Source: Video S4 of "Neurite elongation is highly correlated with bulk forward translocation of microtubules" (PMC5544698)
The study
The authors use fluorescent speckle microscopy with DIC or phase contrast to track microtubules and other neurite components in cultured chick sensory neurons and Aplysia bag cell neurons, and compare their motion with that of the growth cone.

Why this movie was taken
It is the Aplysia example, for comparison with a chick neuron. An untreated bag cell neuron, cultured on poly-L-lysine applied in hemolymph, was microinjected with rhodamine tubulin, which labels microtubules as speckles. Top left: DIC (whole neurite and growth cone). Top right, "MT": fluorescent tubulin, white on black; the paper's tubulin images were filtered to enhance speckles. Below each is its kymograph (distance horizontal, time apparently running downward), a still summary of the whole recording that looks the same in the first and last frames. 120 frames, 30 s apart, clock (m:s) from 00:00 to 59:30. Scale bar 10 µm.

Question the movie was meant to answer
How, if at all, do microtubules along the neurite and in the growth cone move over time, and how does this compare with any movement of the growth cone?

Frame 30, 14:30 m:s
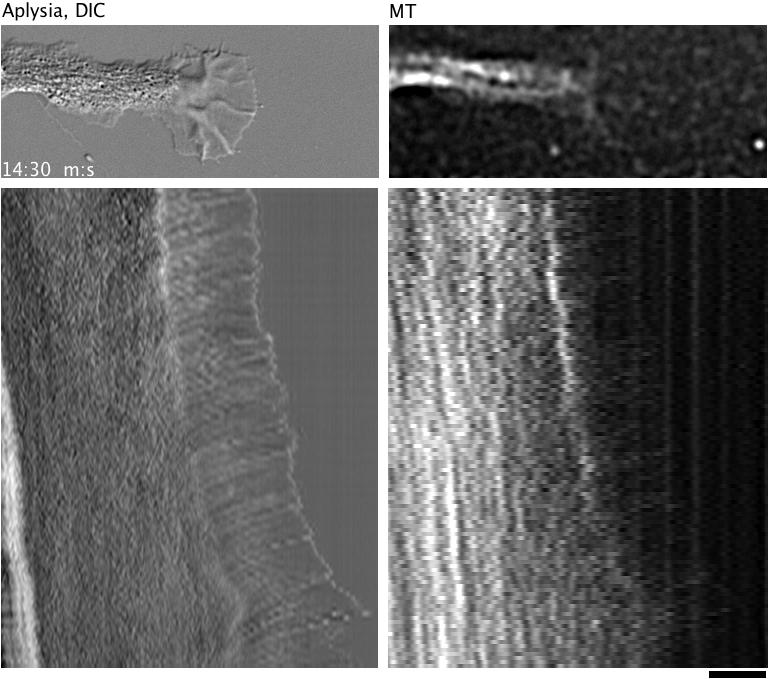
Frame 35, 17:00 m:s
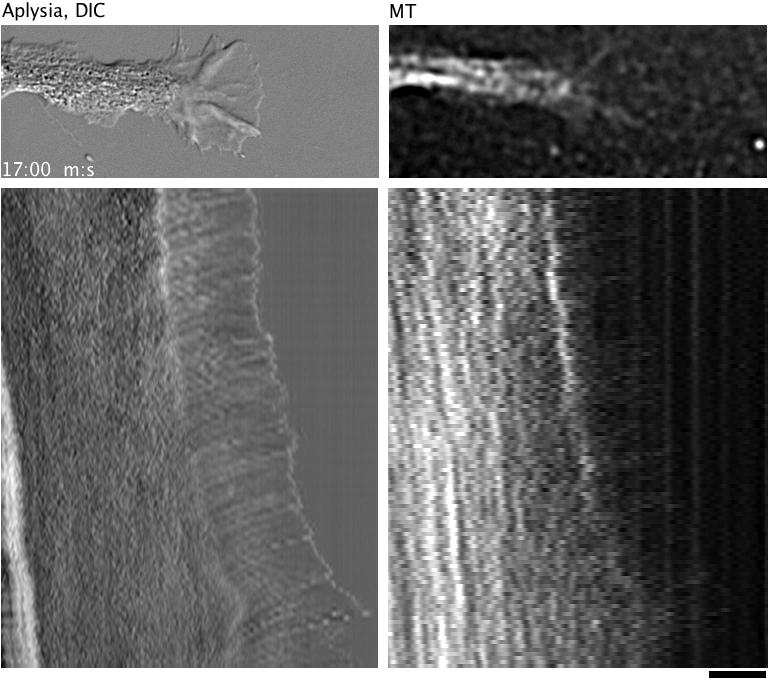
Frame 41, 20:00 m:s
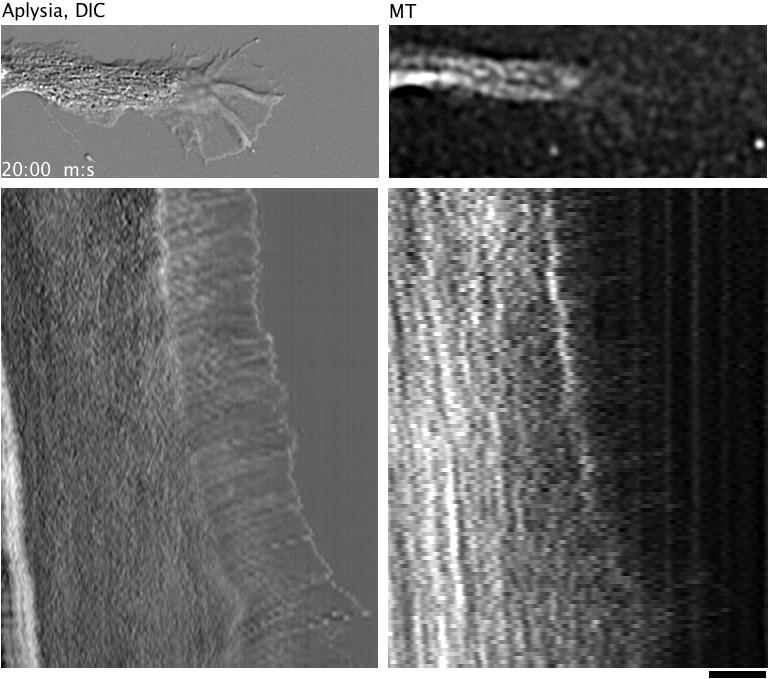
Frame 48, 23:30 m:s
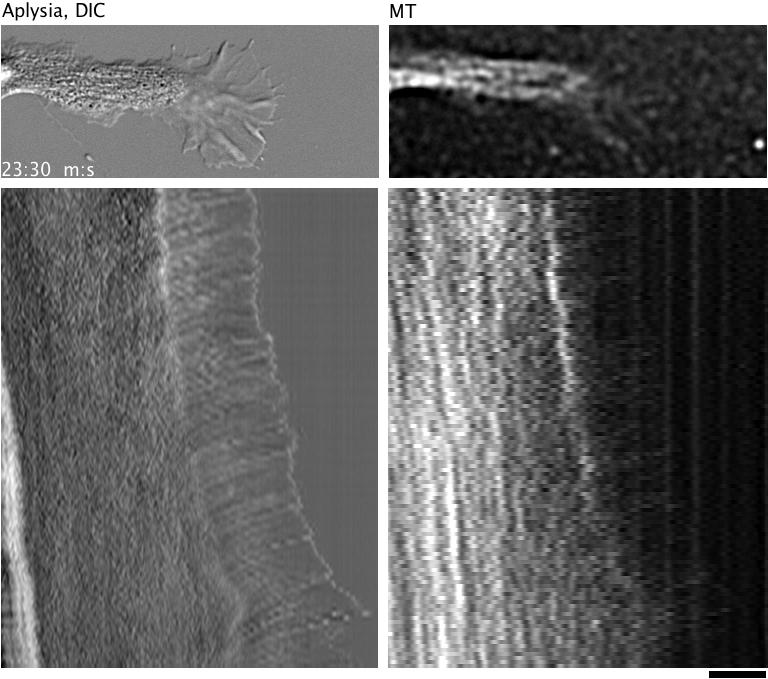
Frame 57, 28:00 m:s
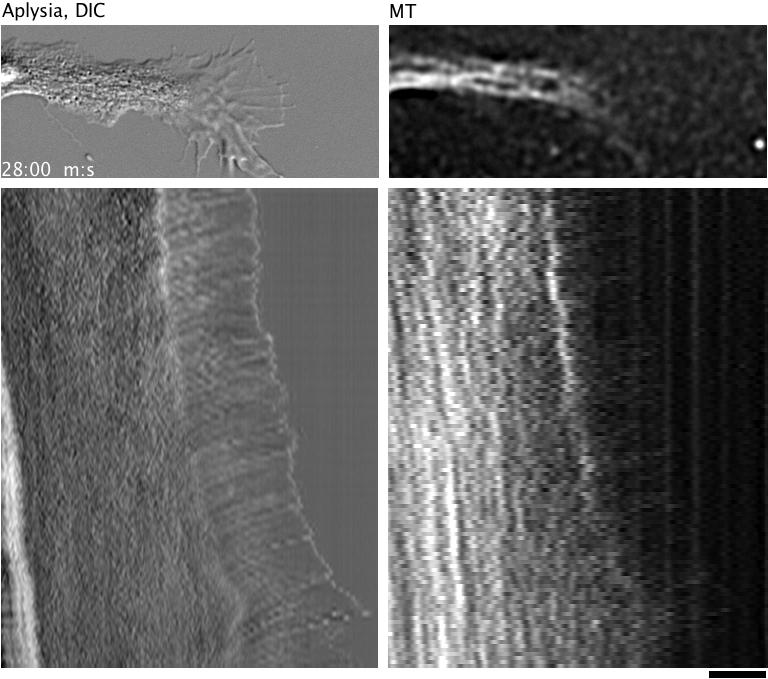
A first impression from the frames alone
Array end and leading edge seem to take turns advancing, like an inchworm. The largest forward steps rarely coincide. Around 12-14:30 the bundle end and granules creep forward 1-2 µm while the front gains nothing or slips back. From 17:00 to 20:00 the front jumps with little array movement. From 41:30 to 47:00 the front gains 4-5 µm and the granules only 1-2 µm. From 47:00 to 49:30 the bundle end extends 4-6 µm while the front gains about 1 µm. From 49:30 to 51:00 the front gains again, and from 51:00 to 53:30 the bundle end advances while the front stalls and withdraws. Alternation would be expected if contraction both pulls the array forward and restrains the edge, or if microtubule arrival permits the next protrusion. The notes describe smooth array against bursty front, not anti-phase movement. Few episodes and noisy bundle tips make this tentative.

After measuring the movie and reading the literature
Nerve tip and its core advance unevenly
In one growing sea-slug neuron the front edge and the microtubule core behind it often advance by different amounts, but most measurements (five of seven ways of marking the core) do not show the two taking turns, and the two that do depend on a late stretch of the film.

First, what counts against a simple answer. Two of seven ways of marking the microtubule core give a significantly negative correlation with the front. There is one Aplysia cell, and no force, myosin or assembly measurement, so no mechanism was tested.

A growing neurite has a thin front and, behind it, a core of microtubules and granules. The first reader saw these taking turns and suggested a contraction-driven cycle.

The impression has substance. The stage did not drift, and the front gained about 14 µm, in bursts. The core's end is less certain, because the bundle tapers into faint strands. Four of the reader's six episodes hold: at 41.5-47 min, for example, the front gained 4.6 µm and the core about 1 µm. One depends on threshold, and in another the growth cone swings sideways and partly out of view.

Unequal steps need not alternate. Over the hour, five of seven core trackers show no consistent opposition. Treated as a family, their mean correlation is not significant in any of 18 settings, although the single most negative tracker is in four. The exceptions are a half-mass fit and a bright-bundle contour. Before 41 min the bright contour moves with the front; afterwards it moves against it, while the dimmer contour moves with it. I infer that the bundle thins as the front surges. Granules do not follow that pattern, though one granule threshold is negative before 41 min at one smoothing, and some coarse bins are negative.

The tests could see moderate opposition: half-amplitude alternation was recovered in 55-100% of trials, quarter-amplitude in only 15-53%. The chosen episodes oppose no more often than independent series do (p 0.11-0.91), although their size-weighted product is negative for tubulin contours. A 3-5 min delay of core behind front rests on one burst. None of three chick movies shows opposition, one being underpowered at some settings.

The source paper already states that elongation and microtubule advance 'do not occur in lock step, but are more likely to undergo cycles', and Figure 3C shows this cell's kymographs. Protrusion followed by microtubule invasion is the described cycle for this cell type.

My reading, for this one cell: a bursty edge ahead of a slower core, mostly uncoupled from minute to minute, with a late surge during which the bundle tapers. Unequal steps are seen; independence and tapering are inferred. More Aplysia cells, a path-following axis and traction imaging would settle weak opposition.

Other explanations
1. Protrusion then engorgement, core following the front by minutes. For: max r +0.65 to +0.76 at +3 to +5 min for A0.3, A0.4, G0.4 in the full record (p 0.00-0.08). Against: 1 burst only; cut at 41 or 47 min it disappears. Probability 0.15; ordinary if true.
2. Real anti-phase (contraction or microtubule arrival gating protrusion). For: 4 of 6 episodes, sigmoid and A0.5. Against: 5 of 7 trackers, joint mean r, 0 of 3 chick movies. Required tests that cannot be run here: more Aplysia cells, traction imaging, myosin perturbation. Probability 0.12.
3. Artefact of geometry for the 51-53 min episode: the cone turns and leaves the crop. Likely (0.8) for that 1 of 6 episodes; it does not explain the earlier ones. A curved, path-following axis was not built.
4. Stage drift: excluded.
5. Scattered lagged minima (A0.4 -0.39 at -1.5 min; G0.4 -0.38 at +1; G0.6 -0.63 at +5.5; A0.5 -0.52 at -8; p 0.00-0.03): lags disagree between trackers, so no consistent cycle.

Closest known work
Nearest: PMC5544698 itself (opened): same cell, states not in lock step and likely cycles; lacks phase or lag analysis.
PMC4870373 (opened): Aplysia bag cell growth cones; describes protrusion followed by microtubule/organelle invasion, then consolidation; no velocity correlation in the passages read.
PMC3823856 (passage opened): Protrusion-Engorgement-Consolidation hypothesis and bulk translocation; no alternation test in that passage.
PMC4624864 (opened): random tension fluctuations over tens of seconds in rat axons; no microtubule tracking in the passages read.
Left as new: only a within-cell phase test, whose result here is largely negative and in 1 Aplysia cell.

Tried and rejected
First core trackers jumped between thresholds, replaced. First chick crops included a white gap, discarded; second version had drop-outs, repaired. Texture displacement gave near zero in distal windows, which followed the boundary, though a control shift was recovered (0.305 for 0.300 px/frame); its lack of correlation with the front (r -0.19 to +0.27) is not used as evidence. Binned comparisons change sign with bin width and tracker. The 3-5 min delay rests on 1 burst. The sigmoid tracker was not dropped, although it recovers only 4.6 µm of advance, and its power is high (92% at half amplitude). Searches for alternation or inchworm advance found no direct match.

